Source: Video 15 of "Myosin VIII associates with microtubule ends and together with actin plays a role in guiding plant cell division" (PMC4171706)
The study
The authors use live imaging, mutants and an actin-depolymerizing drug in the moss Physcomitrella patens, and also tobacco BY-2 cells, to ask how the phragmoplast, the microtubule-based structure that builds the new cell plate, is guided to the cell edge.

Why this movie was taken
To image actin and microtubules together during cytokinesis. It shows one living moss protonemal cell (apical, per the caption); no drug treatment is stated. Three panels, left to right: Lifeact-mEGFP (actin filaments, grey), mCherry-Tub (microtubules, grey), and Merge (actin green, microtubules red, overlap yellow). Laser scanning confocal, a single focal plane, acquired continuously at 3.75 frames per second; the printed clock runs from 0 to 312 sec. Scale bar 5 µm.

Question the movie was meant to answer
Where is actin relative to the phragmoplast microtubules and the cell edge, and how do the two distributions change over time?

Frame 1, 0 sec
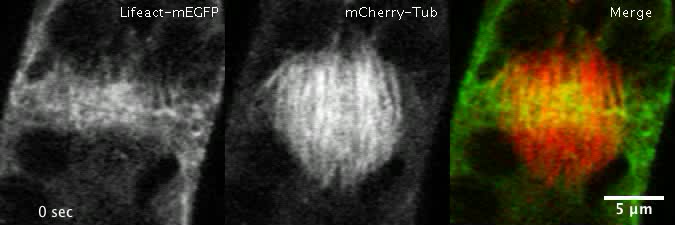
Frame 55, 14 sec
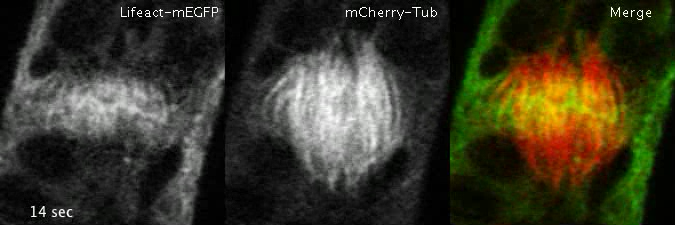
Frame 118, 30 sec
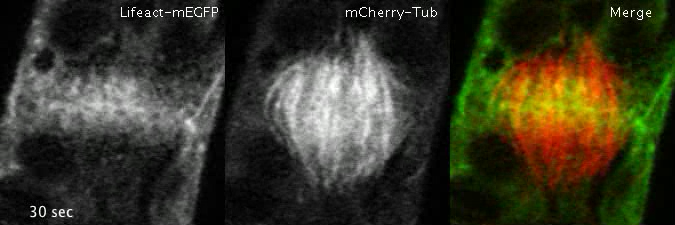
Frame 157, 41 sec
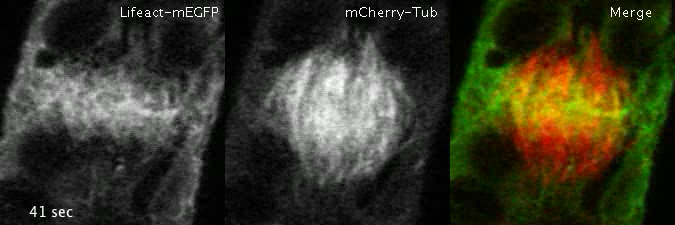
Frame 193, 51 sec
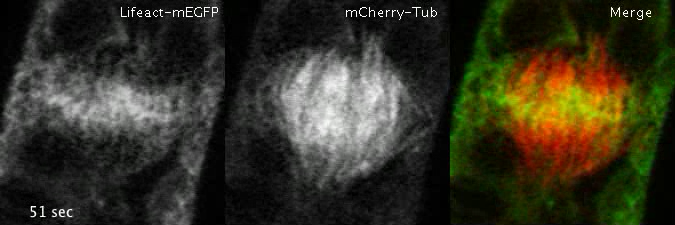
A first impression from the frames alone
Axial shortening looks one-sided: the lower half loses its taper while the upper boundary hardly moves. Frames: at 0-53 sec the lower end tapers well below the actin band, so the band sits nearer the upper end. By 256-312 sec the lower end is blunt and the array is more nearly symmetric about the band, while the upper dense boundary has moved much less. The notes describe overall shortening and lower-end blunting but not this approach to symmetry. Inference: minus-end loss may be faster in the longer half, equalizing half-lengths after an asymmetric spindle-to-phragmoplast transition. Alternatives are vacuole encroachment below or focal tilt.

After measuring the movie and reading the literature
Phragmoplast loses its lower taper; both halves shorten
In this one dividing moss cell the faint tapered lower end of the microtubule array recedes more than the upper end, but the dense parts of both halves shorten by similar amounts and do not settle at equal length.

The tests that matter most, z-stacks and marked minus ends, cannot be run on this movie, and no other movie of the paper shows lasting equalization (0 of 3 measured).

The phragmoplast in Video 15 begins with a longer, tapered lower end and finishes shorter, wider and blunter. The first reader saw the lower end retreat while the upper boundary hardly moved, and proposed faster minus-end loss in the longer half.

I measured each half from the actin midline after correcting the tilt. In this one cell the taper does go: at the faint 25% contour the lower half loses 1.16 µm and the upper 0.46 µm, under every midline the lower half loses more there (5 of 5), and the ratio falls from 1.26 to 1.11. 

The denser array tells a different story. At half-maximum the upper half loses 0.63 µm and the lower 0.80 µm; at the 75% contour the upper loses slightly more. The half-maximum ratio falls from 1.15 to 0.94 and returns to about 1.12-1.15, so near-symmetry is a crossing, not an end state. The lower half is ahead by 180-240 s in 15 of 15 midline and contour settings, but the upper half is already shortening by 90-145 s, and how much of its loss is early depends on the midline (25-69%). In the middle columns the lower edge even partly returns. A synthetic 20% shortening of the lower half was recovered, so a one-sided change would have been seen.

Elsewhere, wild-type Video 9 wanders from 0.92 to 1.16 (up to 1.25 in a coarser pass), Video 14 shortens on both sides, and the Video 12 control does not shorten.

Vacuole growth is unlikely, as dark areas below do not increase. A slight rotation out of the plane remains open: wall position and fine detail argue only weakly against defocus. Cause is therefore untested.

The source paper uses this movie for actin at the leading edge; Figures 7-10, both supplements and the passages searched contain no half-length measurement. Control of phragmoplast length at distal ends is already described in Arabidopsis (katanin), and whole length has been measured in an Aurora mutant. What is left as new is a transient timing difference in one cell.

I conclude that one-sidedness holds only for the faint outer contour, and that equalization by length-dependent minus-end loss is not supported.

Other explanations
1) Focal change or out-of-plane rotation (about 25%). The needed test, a z-stack, cannot be run. For: contour-dependent result, partial return of the lower edge, midline wandering about 4 px. Against: walls stay within about 4 px, and fine-detail contrast does not fall in either half (upper 0.067 to 0.070, lower 0.052 to 0.072). That proxy is affected by noise, so it only weakly argues against defocus; rotation stays open.
2) Length-dependent minus-end loss equalizing the halves (about 7%). For: 25% contour; first 200 s. Against: ratio reverses at 50%, goes the other way at 75%, 0 of 3 other movies.
3) Vacuole encroachment (about 5%). Dark area below does not grow: lower left 20.5 to 20.4 µm², lower right 18.0 to 14.9 (thresholded and approximate). Movement of an organelle without growth is not excluded.
4) Bleaching or threshold bias (about 3%). Peak falls about 10% (199 to 180); edges are normalised, but the faint contour is most exposed to background.

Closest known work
Nearest opened: PMC7866812 (passages). It states that katanin lies at phragmoplast minus ends distal to the plate and probably trims microtubules to length; fra2 phragmoplasts are longer. Same: length set at distal ends. Differs: Arabidopsis, fixed cells in the passages read, no per-half time course.
PMC11074315 (passages): late/early total phragmoplast length, largely unchanged in WT, about 1.5-fold longer in aur1 aur2. Same: axial length over time. Differs: Arabidopsis, both halves summed.
PMC9072379 (passages): moss TPX2 at spindle poles and phragmoplast edges falls during cytokinesis; no half-lengths in passages read.
PMC5944918, PMC6747500 (passages): no per-half measurement found. De Keijzer 2017 (moss overlap shortening) known only by its citation in PMC7866812; not opened.
Left as new: only a transient difference in timing between halves in one cell.

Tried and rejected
My first version said the lower half shortens first and the upper mostly later; the multi-midline test and fixed-midline series show the upper order is midline-dependent, so I withdrew it. The tubulin dip as midline was too noisy. The half-mass ratio does not support equalization: upper/lower 1.17 at start, about 0.95-1.09 at 195-240 s, 1.23 at the end. Vacuole growth was tested by dark area and not found. Video 9's earliest bins have an immature plate. LatB movies were not measured because plates are oblique and arrays irregular or hollow.

